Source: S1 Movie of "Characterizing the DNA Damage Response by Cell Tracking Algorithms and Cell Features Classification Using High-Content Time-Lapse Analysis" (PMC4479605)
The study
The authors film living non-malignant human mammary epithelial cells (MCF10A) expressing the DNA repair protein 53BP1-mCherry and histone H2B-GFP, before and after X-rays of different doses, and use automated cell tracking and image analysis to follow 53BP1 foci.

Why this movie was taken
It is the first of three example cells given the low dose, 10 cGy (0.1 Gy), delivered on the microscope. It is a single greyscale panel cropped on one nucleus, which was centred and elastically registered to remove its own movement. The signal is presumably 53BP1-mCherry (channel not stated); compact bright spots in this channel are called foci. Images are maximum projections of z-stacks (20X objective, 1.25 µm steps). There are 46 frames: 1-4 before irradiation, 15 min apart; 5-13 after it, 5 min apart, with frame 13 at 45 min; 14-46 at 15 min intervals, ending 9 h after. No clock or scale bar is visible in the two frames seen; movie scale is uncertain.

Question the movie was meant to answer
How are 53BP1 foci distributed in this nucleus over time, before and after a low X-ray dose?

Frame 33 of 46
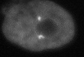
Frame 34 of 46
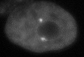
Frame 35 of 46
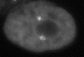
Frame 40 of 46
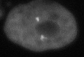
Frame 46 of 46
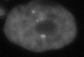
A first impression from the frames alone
A long-lived focus appears to end by opening into a diffuse cloud with residual specks. Seen: a faint glow lies beside the compact focus at frames 42-43, the focus stretches along the nucleolar border at 44, and by 46 there are two weak specks with a diffuse patch. The earlier notes found the wider area's total signal nearly conserved while the core fell. Established: unbound 53BP1 mixes through the nucleoplasm within seconds, so a lasting patch implies bound protein. Inference: the decorated domain may decondense before releasing 53BP1, making a cloud an intermediate in focus disassembly rather than simple fading. The edge focus instead shrank to a small spot, so there may be two routes.

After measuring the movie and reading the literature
A repair spot breaks into specks and haze
In one cell a long-lived DNA-repair spot beside the nucleolus breaks into weak specks and a faint haze within about 15 minutes, but in the four other spot endings measured the signal was simply lost, so a haze that stores the protein is not shown.

First, what is missing or went against the finding. The claim that a decondensing domain holds its 53BP1 in a cloud needs summed 3D signal, a chromatin reporter and FRAP; none can be had from these maximum projections. The test that could be run, whether signal is conserved in other endings, came out against it: 0 of 4.

The cell carries two long-lived 53BP1 foci on the nucleolar border. The upper one is a tight spot until frame 43, is stretched at 44, and at 45, 15 minutes later, is replaced by two weak specks and a faint haze. Peak excess goes 1.69, 1.46, 1.31, 0.67 at frames 42-45. Sharpness is unchanged, so whole-image blur does not explain it.

The finer claims hold less well. Against 27 control regions the haze is within texture at 42-43, clear only at 45 and marginal at 46. The place was as bright at 32-35. The regional total is nearly flat (54.1, 52.0, 53.6, 46.4 at frames 43-46), but the net loss in the focus area is about control scatter, and a new spot enters the region at 46. The lower focus weakens as well.

I measured four endings in two other low-dose cells. Two broaden at half-maximum: the S2 central focus (15-20 to 31 pixels) and the S3 right focus (14-16 to 31). The S2 upper focus looks like a thread with beads but its area does not grow, and the S3 top focus shrinks in place, 16 to 7. All four lose signal, by about 67% in one and 90% or more in three. In both broadening cases much of the loss comes before the broadening, opposite to the proposed order.

So 3 of 5 hand-picked endings, including the main one, broaden while a focus ends. The best reading is loosening or fragmentation during ordinary loss of 53BP1. Splitting into foci that would re-form stays open, because the movie stops one or two frames into the event. Cause, chromatin state and cell-cycle phase are untested.

In the parts read, the source paper treats 'resolving' as protein returning to background and shows this cell as a time projection; Figs 1-3, 5 and 7 were not opened. The nearest paper opened, PMC12461648, describes loose, shape-changing foci but could not track their disappearance. PMC7555951 describes late enlargement with suggested decondensation, and PMC5751214 calls dissolution unexplained. What is left is a new case of a known kind, of modest interest.

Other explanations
1) Domain decondenses first and carries bound 53BP1 into a cloud before release (first reader). About 12%. For: main total flat at f43-46; stretch at 44 precedes the main loss at 45. Against: conserved total in 0 of 4 other endings; in S2 central the total falls 150 to 82 by f22 while area is only 15-23 px, and in S3 right 612 to 398 by f25 with area 14-18 px, so loss comes before most broadening; early glow not above controls. Needed tests (chromatin reporter, 3D sum, FRAP) cannot be run on these files.
2) Split or remodelling, not disassembly. About 18%. For: sharp specks, new spot at f46, total retained; in S2 a dimmed area becomes bright again (f15-20), identity not tracked. Against: re-forming is not seen here because the film ends.
3) Separate patch coinciding with a fading focus. About 7%. For: place equally bright at f32-35; an unrelated diffuse patch, then ring, before X-rays at f2-3. Against: timing, and f45 above all controls.
4) Focus shift, tilt or registration. About 3%. Against: edge and texture unchanged, sharp specks. Loss of part of the focus from the z-stack cannot be excluded.

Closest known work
Nearest opened: PMC12461648 (passages). Compact, mostly stationary 53BP1 foci versus amorphous, loose, shape-changing ones. Same: loose, changing foci in live cells. Differs: RPE1, aphidicolin; says disappearance of amorphous foci could not be tracked.
PMC7555951 (opened, passages): live tracks after X-rays with splitting and merging; foci grow from 0.8 to 1.3 um2 after 500 min, decondensation suggested, but with rising 53BP1. Differs: growth, not ending.
PMC5751214 (opened, passages): 53BP1 bodies dissolve in early-mid S phase 'through a process that still need to be elucidated'. Differs: no shape described in passages read.
PMC3905848 (abstract only): 53BP1 focus volume doubles by 8 h in G2.
PMC5855741, PMC10620078 (abstract only): live focus kinetics; clustering of damaged domains.
Left as new: only the shape sequence of a few endings at low dose.

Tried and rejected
Glow at f42-43 as an early cloud: within control scatter. Conserved signal as a rule: 0 of 4 other endings. Whole-image blur: edge and texture unchanged. Saturation: none after f1. Half-maximum area at low peak (main f45, S2 f24-25) not relied on, as texture inflates it. Thresholded halo totals depend on local background and were checked by difference from f37-41 with control regions. Not run: edge-focus measurement, scoring of S4, S7 and S8, blind event selection.

